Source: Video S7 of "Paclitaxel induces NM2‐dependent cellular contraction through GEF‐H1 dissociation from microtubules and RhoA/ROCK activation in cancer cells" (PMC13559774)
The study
The authors treat cultured cancer cells with drugs that act on microtubules or on tubulin acetylation, and test how these affect GEF-H1, a RhoA activator that can bind microtubules, and cell contractility.

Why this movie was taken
It shows a live human U2OS osteosarcoma cell on fibronectin, co-transfected with GFP-GEF-H1 (green) and mCherry-α-tubulin K40R (magenta), a mutant that cannot be acetylated at lysine 40; overlap looks whitish. The cell is treated with 5 µM tubacin ("TUBA"), an inhibitor of the tubulin deacetylase HDAC6. Filming starts before the drug; the TUBA label is absent in the first frame and present in the last. Single panel, TIRF microscopy (only a thin layer near the coverslip is lit), one image every 30 s; no clock or scale bar. Unsure: the caption says K40R, but a companion movie shows tubacin with wild-type tubulin, and 200 frames are more than the 30 min after treatment stated for K40R.

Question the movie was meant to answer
Does the distribution of GEF-H1 or of tubulin change after tubacin is added, and if so, when and where?

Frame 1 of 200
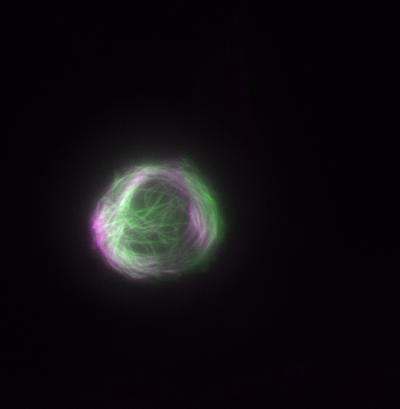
Before the drug, this osteosarcoma cell holds much of its GEF-H1 on microtubules: GFP-GEF-H1 traces long filaments, many of them shared with the mCherry-tubulin signal. In other work, microtubule-bound GEF-H1 is largely inactive; once released, it can switch on RhoA, which drives myosin contractility through ROCK. The lattice therefore acts as a store for a contractility signal. HDAC6 removes acetyl groups from α-tubulin lysine 40, inside the microtubule lumen, so blocking it with tubacin should raise acetylation. The K40R mutant, if it is the tubulin here, cannot be acetylated, though the cell's own tubulin still can. The test is whether GEF-H1 leaves or redistributes along microtubules anyway.

The cell is compact and nearly round, and its microtubules bend along the margin into a thick ring, as expected when growing polymers meet the edge of a poorly spread cell. Finer, GEF-H1-decorated microtubules cross the middle, probably beneath the nucleus. The haze between them may be unbound GEF-H1. Tubulin dominates one edge and GEF-H1 the opposite edge, but a sideways offset between the two channels could produce this, so I would not yet call it polarity. One frame cannot show dynamics or RhoA activity; it sets the baseline.

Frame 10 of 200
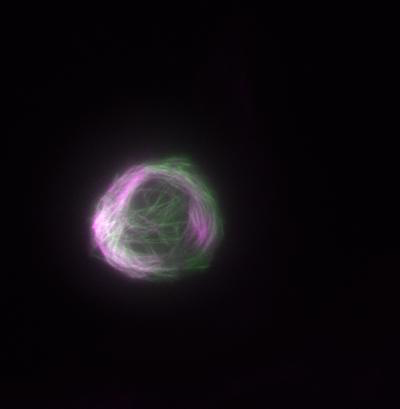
The cell's microtubule lattice stays largely intact over these 4.5 minutes, but its GEF-H1 signal falls relative to tubulin. Most of that fall comes within the first minute, in the peripheral ring, the central filaments and the haze between them; the balance then changes little. No TUBA label has appeared, so I would not attribute it to HDAC6 inhibition. Simple release from microtubules should leave more GEF-H1 in the cytosol, yet the haze dims too, so early bleaching or a shift in TIRF illumination or focus is more likely.

GEF-H1 still marks fine microtubules across the middle, so binding persists. The strong GEF-H1 rim on one side has faded, so a fixed channel offset alone cannot explain the earlier asymmetry. A few GEF-H1-decorated filaments project slightly farther at the margin, probably through polymer growth or sliding. The cell stays rounded without clear contraction, giving no sign of a RhoA-driven response.

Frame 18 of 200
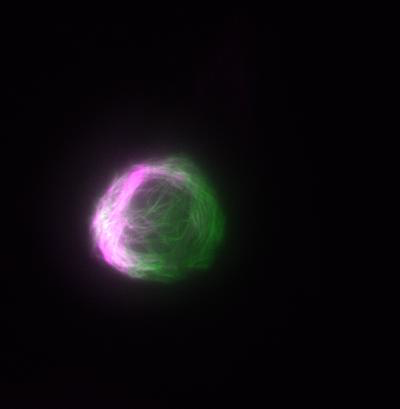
The cell holds its microtubule lattice and bound GEF-H1 nearly steady for about 3.5 minutes, with the fine central filaments only rearranging slightly. Then, within one 30-s interval, the two signals split across the cell: mCherry-tubulin loses over 60% of its signal on one flank and gains about 10% on the opposite one. GFP-GEF-H1 hardly changes on either (by about 3% or less), so the flank that lost tubulin now looks GEF-H1-rich only because the overlapping tubulin signal has gone.

Microtubules probably have not disassembled on that flank, because GEF-H1 still traces curved filaments there at unchanged strength. Real depolymerisation or local release should have changed GEF-H1 as well, and half a lattice's tubulin could hardly be lost so quickly. A fault confined to mCherry excitation or detection fits better than a focus change, which should have affected both markers. No TUBA label is visible yet, and the cell's outline in GEF-H1 barely changes, so there is still no sign of RhoA-driven contraction.

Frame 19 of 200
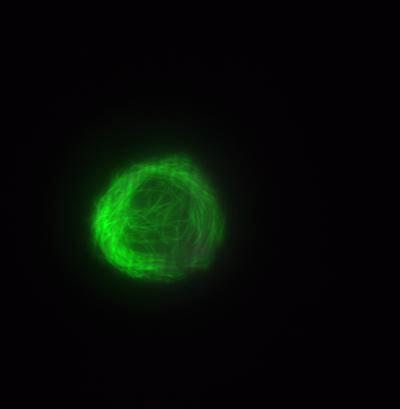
The cell keeps its microtubule lattice through this 30 s, although the mCherry-tubulin signal is almost lost. GFP-GEF-H1 still traces the peripheral ring and many of the same fine central filaments, so the polymer it binds must still be there. Real depolymerisation would have scattered GEF-H1 into haze. Tubulin's faint remnant now lies along the flank where it was weakest 30 s ago, because the opposite flank has lost more than 90% of its signal. A reversal this fast supports failed mCherry excitation or detection, not tubulin movement.

GEF-H1 now looks strongest on the formerly tubulin-rich flank, but its signal there has risen by only about 4%: it was already there, hidden in the overlap. The GEF-H1 distribution is therefore essentially the one seen before tubulin failed, with more on that flank and curved filaments still resolved on the other. With no TUBA label and the outline unchanged, nothing here indicates a drug response or contraction.

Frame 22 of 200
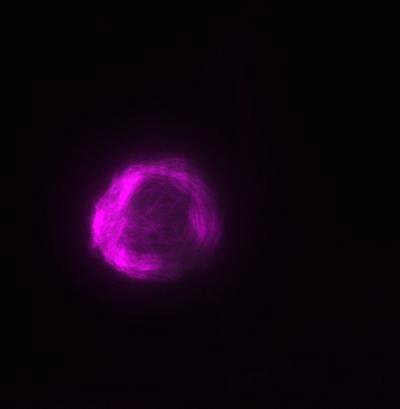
The cell still has its microtubule lattice, since mCherry-tubulin reappears in the peripheral ring and in fine filaments across the middle. The central filaments it shows largely match those GEF-H1 traced a minute earlier. Because each marker is seen here without the other, this is good evidence that GEF-H1 sits on these microtubules and that the polymer never left. Regrowth would be expected to spread along individual microtubules, whereas tubulin returns across one flank at once and fills the cell 30 s later.

GFP-GEF-H1 is lost in the same way. Its signal nearly halves on the flank where tubulin first returns, stays full on the other flank, and is almost gone everywhere 30 s later. The earlier tubulin loss also began on that flank. A repeated, straight-fronted order in both markers fits a shutter, filter or beam fault crossing the field. Release into the cytosol should leave haze, and degradation would not move as a front. Whether GEF-H1 is still bound cannot be judged while its signal is missing. No TUBA label has appeared, and the outline shows no clear contraction.

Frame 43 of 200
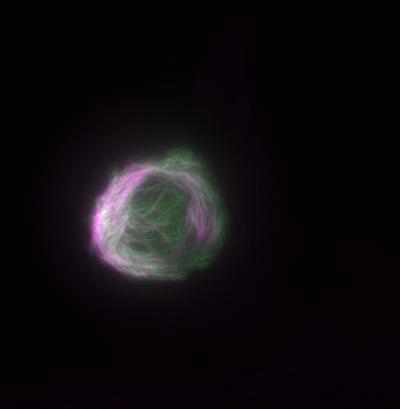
The cell still has GEF-H1 on its microtubules: GFP-GEF-H1 is back within 90 s, on the peripheral ring and fine central filaments. Such a rapid return in the same pattern supports lost GFP excitation or detection over release and rebinding, answering the question left open at the last note. GEF-H1 returns first on the same flank where the earlier losses began and covers the tubulin-rich flank 30 s later, so this was probably the same optical fault clearing.

For the following minutes the sharing of signal stays broadly stable, and fine central microtubules bend and change course while carrying GEF-H1. The main change is at the margin: a GEF-H1-rich lobe grows outward where the ring leaves the GEF-H1-rich flank, so that part of the edge lies several per cent further out than before the signal losses. Filaments reach into it, so the cell is probably spreading there with GEF-H1-coated microtubules following. Both markers dim slightly on the tubulin-rich flank, most likely through bleaching or focus drift, and haze between filaments does not clearly rise. The cell extends instead of contracting. No TUBA label has appeared, so this growth belongs to the baseline.

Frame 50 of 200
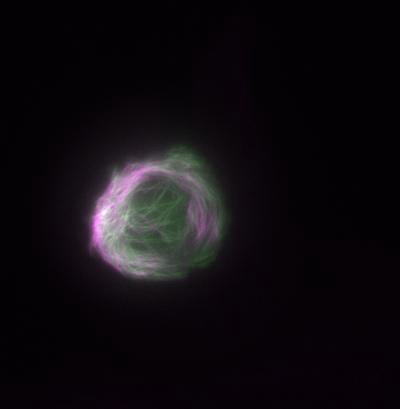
The cell keeps GEF-H1 on its microtubules with no clear redistribution over these 3.5 minutes. GFP-GEF-H1 and mCherry-tubulin hold the same pattern in the peripheral ring, and the fine central filaments keep their general layout, with only small bends and shifts in course. Individual GEF-H1 molecules may still be exchanging on and off the lattice, but the haze between filaments does not clearly rise, so there is no sign of net release.

The GEF-H1-rich lobe at the margin also persists. Its signal is partly filamentous, so it probably contains microtubules carrying GEF-H1, with tubulin too faint there to show well, and is not simply a pocket of soluble protein. The cell's outline neither retracts nor visibly contracts. With no TUBA label yet, this steady stretch is a more useful baseline for judging the drug than the earlier one, when the signals dropped out.

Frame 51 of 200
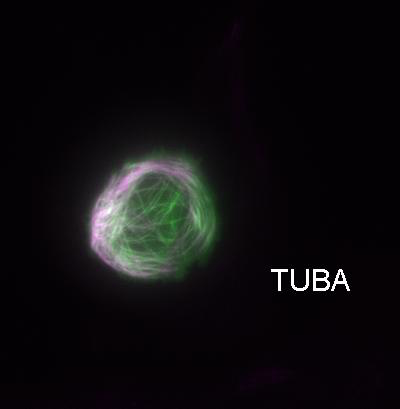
With the TUBA label now on, the cell enters tubacin treatment with GEF-H1 still on its microtubules, but it is not the same cell state as 30 s of filming earlier. The fine filaments have changed layout about as much as they otherwise do over roughly half an hour. Refocusing adds to that mismatch, as both markers sharpen and their alignment shifts slightly, yet filming very probably paused for many minutes. The time since drug addition is therefore uncertain.

Across this break the cell's footprint becomes roughly 5–10% smaller. The GEF-H1-rich lobe is gone, and the margin there and along the adjacent flank lies nearly a tenth closer to the centre, while the tubulin-rich flank stays put. This is the largest inward change so far and could be a real partial retraction during the unseen interval. Refocusing could account for part of it, and nothing shows whether RhoA drove it.

On the retracted flank GEF-H1 is brighter and tubulin about a fifth dimmer, so the balance shifts toward GEF-H1. New binding is possible, but a reset of illumination at the break is at least as likely. Filaments remain sharply marked, giving no sign of release.

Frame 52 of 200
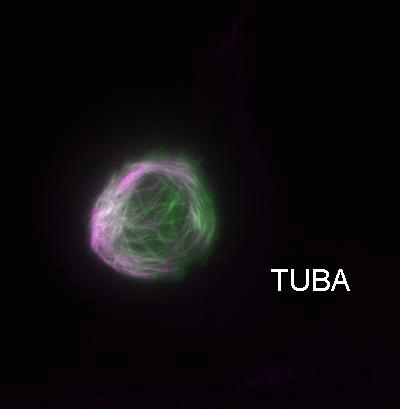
In the first 30 s after the label appears, the cell keeps GEF-H1 on its microtubules, although the GFP-GEF-H1 signal falls by about 12% overall, across the ring, the central filaments and the haze between them. Net release should move GEF-H1 from filaments into haze, so dimming of both argues against it. Tubulin now stands out more along its richer flank, mostly because less GEF-H1 signal overlaps it.

Most of the brightening in the last note was therefore short-lived, which weakens new tubacin-induced binding as its cause. The fall closely resembles the drop of about 14% in the first 30 s of filming, as expected if imaging restarted after a pause: GFP recovers from a dark state, or fresh molecules replace bleached ones, and the signal fades again on re-illumination. On the GEF-H1-rich flank the fall is smaller, and GEF-H1 stays above its pre-label level while tubulin stays below. That changed balance outlasts the flash, though a new illumination setting could still explain it.

The fine central microtubules shift only slightly, and the margin moves no clear distance further inward, so there is no sign of ongoing RhoA-driven contraction.

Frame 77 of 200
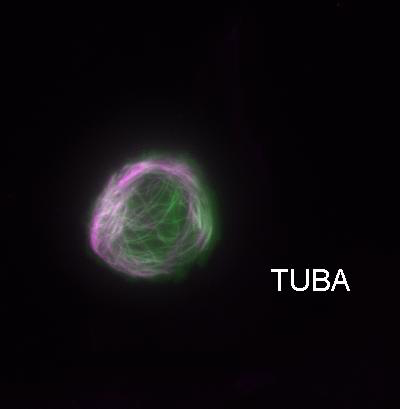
The cell shows no abrupt redistribution of GEF-H1 or tubulin during about 13 minutes under the tubacin label. GFP-GEF-H1 still decorates the peripheral ring and central filaments, and the fall seen in the first 30 s does not continue at that rate. This fits a brief re-illumination effect better than progressive release. Haze remains on the GEF-H1-rich side of the centre, but filaments stay distinct within it, so a small soluble increase cannot be excluded while a large net release is unlikely. Along the margin with a faint, ragged GEF-H1 edge, tubulin begins to dim by about a tenth while GEF-H1 changes less, too small a difference to interpret alone.

The central microtubules gradually shift and bend, and one curved filament stays recognisable for much of the interval, so the array remodels while some polymers probably persist. Similar motion occurred before the drug and does not show stabilisation.

In other cells, tubacin had raised acetylation after one hour (PMC2877100) or two (PMC13751295). Whether it has risen by now is unknown, as nothing here reports acetylation. The fine GEF-H1 projections at the margin become less distinct, yet the cell keeps its rounded outline, with no clear RhoA-driven contraction.

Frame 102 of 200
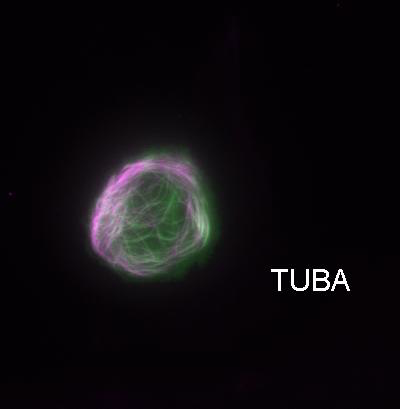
The cell keeps GEF-H1 on its microtubules to about 25 minutes under the tubacin label, and two slow changes develop. On the GEF-H1-rich flank, microtubules carrying both markers draw into a tighter band that brightens by about a fifth in each marker. Equal brightening means bundling or closer contact with the coverslip explains it better than new GEF-H1 binding alone. The margin beside the band moves inward by only a per cent or two, so this is not evidence for RhoA-driven contraction.

Meanwhile tubulin falls by a further tenth or so along the neighbouring margin with the ragged GEF-H1 edge, where GEF-H1 falls by only about 3%, and the opposite margin creeps outward by about 3%. The microtubule array may be starting to shift across the cell, although a slow drift in mCherry illumination could look similar.

In the centre, a curved GEF-H1-decorated filament persists while its neighbours bend and shift. One GEF-H1-rich streak becomes less sharp, probably as filaments splay or leave the TIRF layer; local release is possible, but haze does not spread across the cell. Any rise in acetylation, which this movie cannot report, has not caused a large GEF-H1 release.

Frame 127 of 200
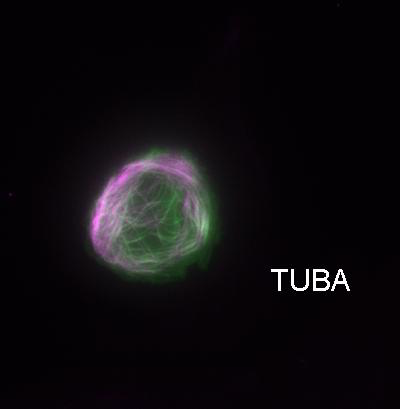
The cell still carries GEF-H1 on its microtubules about 38 minutes into tubacin, but tubulin withdraws from the margin where the GEF-H1-rich flank curves away. Tubulin falls there by about a fifth while GEF-H1 falls by less than 5%, so a fringe holding GEF-H1 with little tubulin becomes wider. The fringe's outer edge hardly advances, except for a small, partly reversed extension at its ragged tip; it widens mainly because the microtubule ring retreats behind it. The fringe is probably thin cytoplasm with soluble GEF-H1, or a few GEF-H1-coated microtubules too faint in tubulin to see. Locally released GEF-H1 is possible, but filaments elsewhere stay decorated and haze does not rise across the cell. A drift in mCherry illumination remains an alternative.

The tight band on the GEF-H1-rich flank brightens for a few minutes, then loosens and dims in both markers, so the bundling was at least partly reversible. On the margin opposite the fringe, tubulin gains slightly. In the centre, the long-lived curved filament loses its outer limb to a tangle of shifting filaments, but its bow is still visible. The array therefore keeps remodelling under the drug, without sustained inward movement of the edge.

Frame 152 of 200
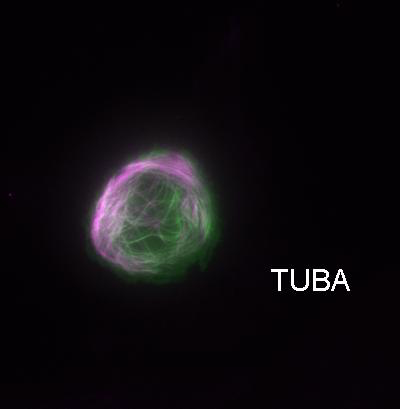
The cell keeps GEF-H1 on its microtubules to about 50 minutes under the tubacin label, while the ring on the GEF-H1-rich flank loosens further. The bright band there breaks into fainter, more separate filaments as both markers dim by about 15%. Selective GEF-H1 release would spare tubulin, and bleaching would dim the whole cell, whose total signal stays steady, so unbundling or movement out of the TIRF layer fits best.

The margin with the GEF-H1 fringe goes on losing tubulin faster than GEF-H1, and tubulin rises a little on the opposite margin. The fringe's outer edge stays in place, so the cell is neither spreading nor retracting there.

On the fringe side of the centre, one long bent filament keeps almost the same course through the whole interval while its neighbours shift, and GFP-GEF-H1 marks it clearly. The same course was already visible at about 25 minutes of drug, so this polymer, or a bundle renewed along one track, has probably persisted for a similar time. Long-lived filaments were seen earlier too, so this does not show stabilisation by acetylation. The GEF-H1-rich streak beside the centre persists as filaments within haze. There is still no clear sign of RhoA-driven contraction.

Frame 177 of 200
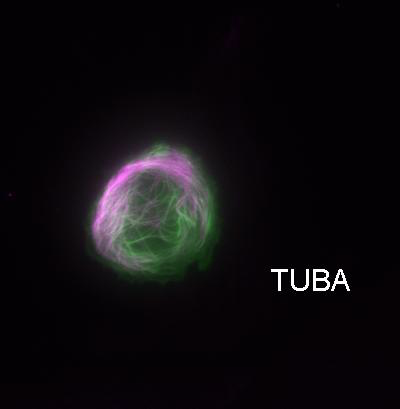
About 63 minutes into tubacin, the cell still holds GEF-H1 on its microtubules. Where the GEF-H1-rich side of the centre meets the ring, filaments gather and bend sharply: a GEF-H1-bright patch appears first, then resolves into kinked filaments that also show tubulin. Polymers pushed together and buckled by motors or actin flow probably explain this. GEF-H1 brightens by about a tenth there while tubulin does not, so closer contact with the coverslip alone is less likely and some extra GEF-H1 binding is possible. Such bending needs no change in acetylation.

The larger, slower trend continues. The margin opposite the fringe pushes outward by about 4% with a small GEF-H1-rich cap at its edge and a thickening tubulin arc behind it; both markers rise there by more than a tenth. On the fringe side tubulin falls by nearly another fifth and GEF-H1 by less. The cell may be extending one margin and building microtubules there while the opposite ring thins, although illumination drift could add to it.

The long bent filament keeps its course and stays clear throughout. With no cell-wide rise in haze and no retraction, general GEF-H1 release or RhoA-driven contraction remains unsupported.

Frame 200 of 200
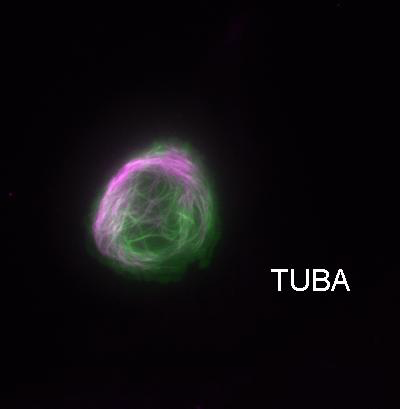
At about 75 minutes into tubacin, the cell still carries GEF-H1 on its microtubules. The kinked filaments beside the GEF-H1-rich side of the centre rearrange into a compact bright knot, while the straight streak next to them loses definition. Continued pushing and buckling, or shifts in and out of the TIRF layer, would explain this. The long bent filament stays clear to the end, slightly reshaped; its course has now been traceable for about 50 minutes, although a neighbour could have taken its place. The margin with the cap edges outward by about another 3%.

Across the period under the label, GEF-H1 is not released from microtubules cell-wide, but the two markers slowly part company. On the fringe side tubulin loses about 60% of its signal and GEF-H1 about a quarter; on the cap side tubulin gains about 60% and GEF-H1 a third. The array has probably shifted toward an extending margin, leaving a thinner ring and GEF-H1 haze behind, or the mCherry illumination has drifted; these cannot be separated here. The regions richest in GEF-H1 relative to tubulin were already becoming so before the drug, so tubacin need not be the cause. No sustained contraction occurs during filming under the label. Acetylation and RhoA activity remain unmeasured.

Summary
This osteosarcoma cell stores much of its GEF-H1 on microtubules, in a thick peripheral ring and finer central filaments. In other work, bound GEF-H1 is inactive, and its release activates RhoA (PMC13751295).

Before tubacin (0–24.5 min), the array bent and shifted while GEF-H1 stayed bound, and a GEF-H1-rich lobe grew at one margin. Losses of each marker around 8.5–12 min were optical: they crossed the cell from the same flank each time, and the same filaments returned. The label appears at 25 min of filming after what was very probably a pause of many minutes, so times since drug are uncertain. Across it the footprint became roughly 5–10% smaller, mostly at the lobe and the GEF-H1-rich flank. This could be partial retraction or refocusing.

Over the next 75 min, GEF-H1 remained on filaments. The ring on the GEF-H1-rich flank tightened by about 25 min, then loosened. Tubulin slowly fell along the adjoining margin, leaving a GEF-H1 fringe, and rose along the opposite margin, which extended by about a tenth. One central filament kept its course for about 50 min, and others buckled into a knot. The cell did not contract during this filmed period.

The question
The movie answers this partly. GEF-H1 is not lost from microtubules: it marks the ring and central filaments before the drug (frame 1) and throughout treatment (frames 51, 127 and 200). In companion movies, cells given paclitaxel or vinblastine visibly lose GEF-H1 filaments to patches and haze, so a large release would be recognisable.

Distribution does change, in two ways. At the label (frames 50–52) the outline, layout and balance of markers jump, with a probable pause and new imaging conditions. Then, from about 10 min onward and most clearly after frame 102, tubulin drops by about 60% on the fringe side and rises by about 60% on the opposite side, while GEF-H1 follows by only about a quarter and a third. The balance was already drifting before the drug. Regional drift is about half as large in the DMSO K40R movie and similar in the tubacin wild-type movie, but with one movie each, and illumination drift possible, I cannot assign it to tubacin or to K40R.

If the tubulin is K40R, persistent binding does not by itself show that K40 acetylation is needed: in other work on U2OS cells, two hours of tubacin acetylated all microtubules without displacing GEF-H1 (PMC13751295). Frames 18–25 cannot be used to judge distribution.

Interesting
1. A GEF-H1 fringe poor in tubulin widens at one margin (frames 102–200), mainly because tubulin recedes while the outer edge stays put. The ring there may be losing microtubules and leaving soluble GEF-H1, a possible local site for RhoA activation, or mCherry illumination may be fading. I am fairly sure of the separation, unsure of its cause. A membrane or volume marker, a RhoA biosensor and flat-field-corrected imaging would test it.

2. Some central microtubules look richer in GEF-H1, relative to tubulin, than parts of the ring (frames 51 and 200). GEF-H1 may prefer certain lattices; in other work it is barely detected on acetylated microtubules in untreated U2OS cells (PMC13751295). Confidence is low to moderate, given uneven illumination. Swapping fluorophores and staining endogenous GEF-H1 with total and acetylated tubulin would help.

3. Central filaments buckle into a knot late in treatment (frame 200), while a long bent neighbour keeps its course from about frame 102. This could reflect motor or actin forces on stable polymers. I am fairly sure of the bending, less sure of filament identity. Plus-end and actin markers, photoactivated tubulin, and motor or myosin inhibition could separate these.

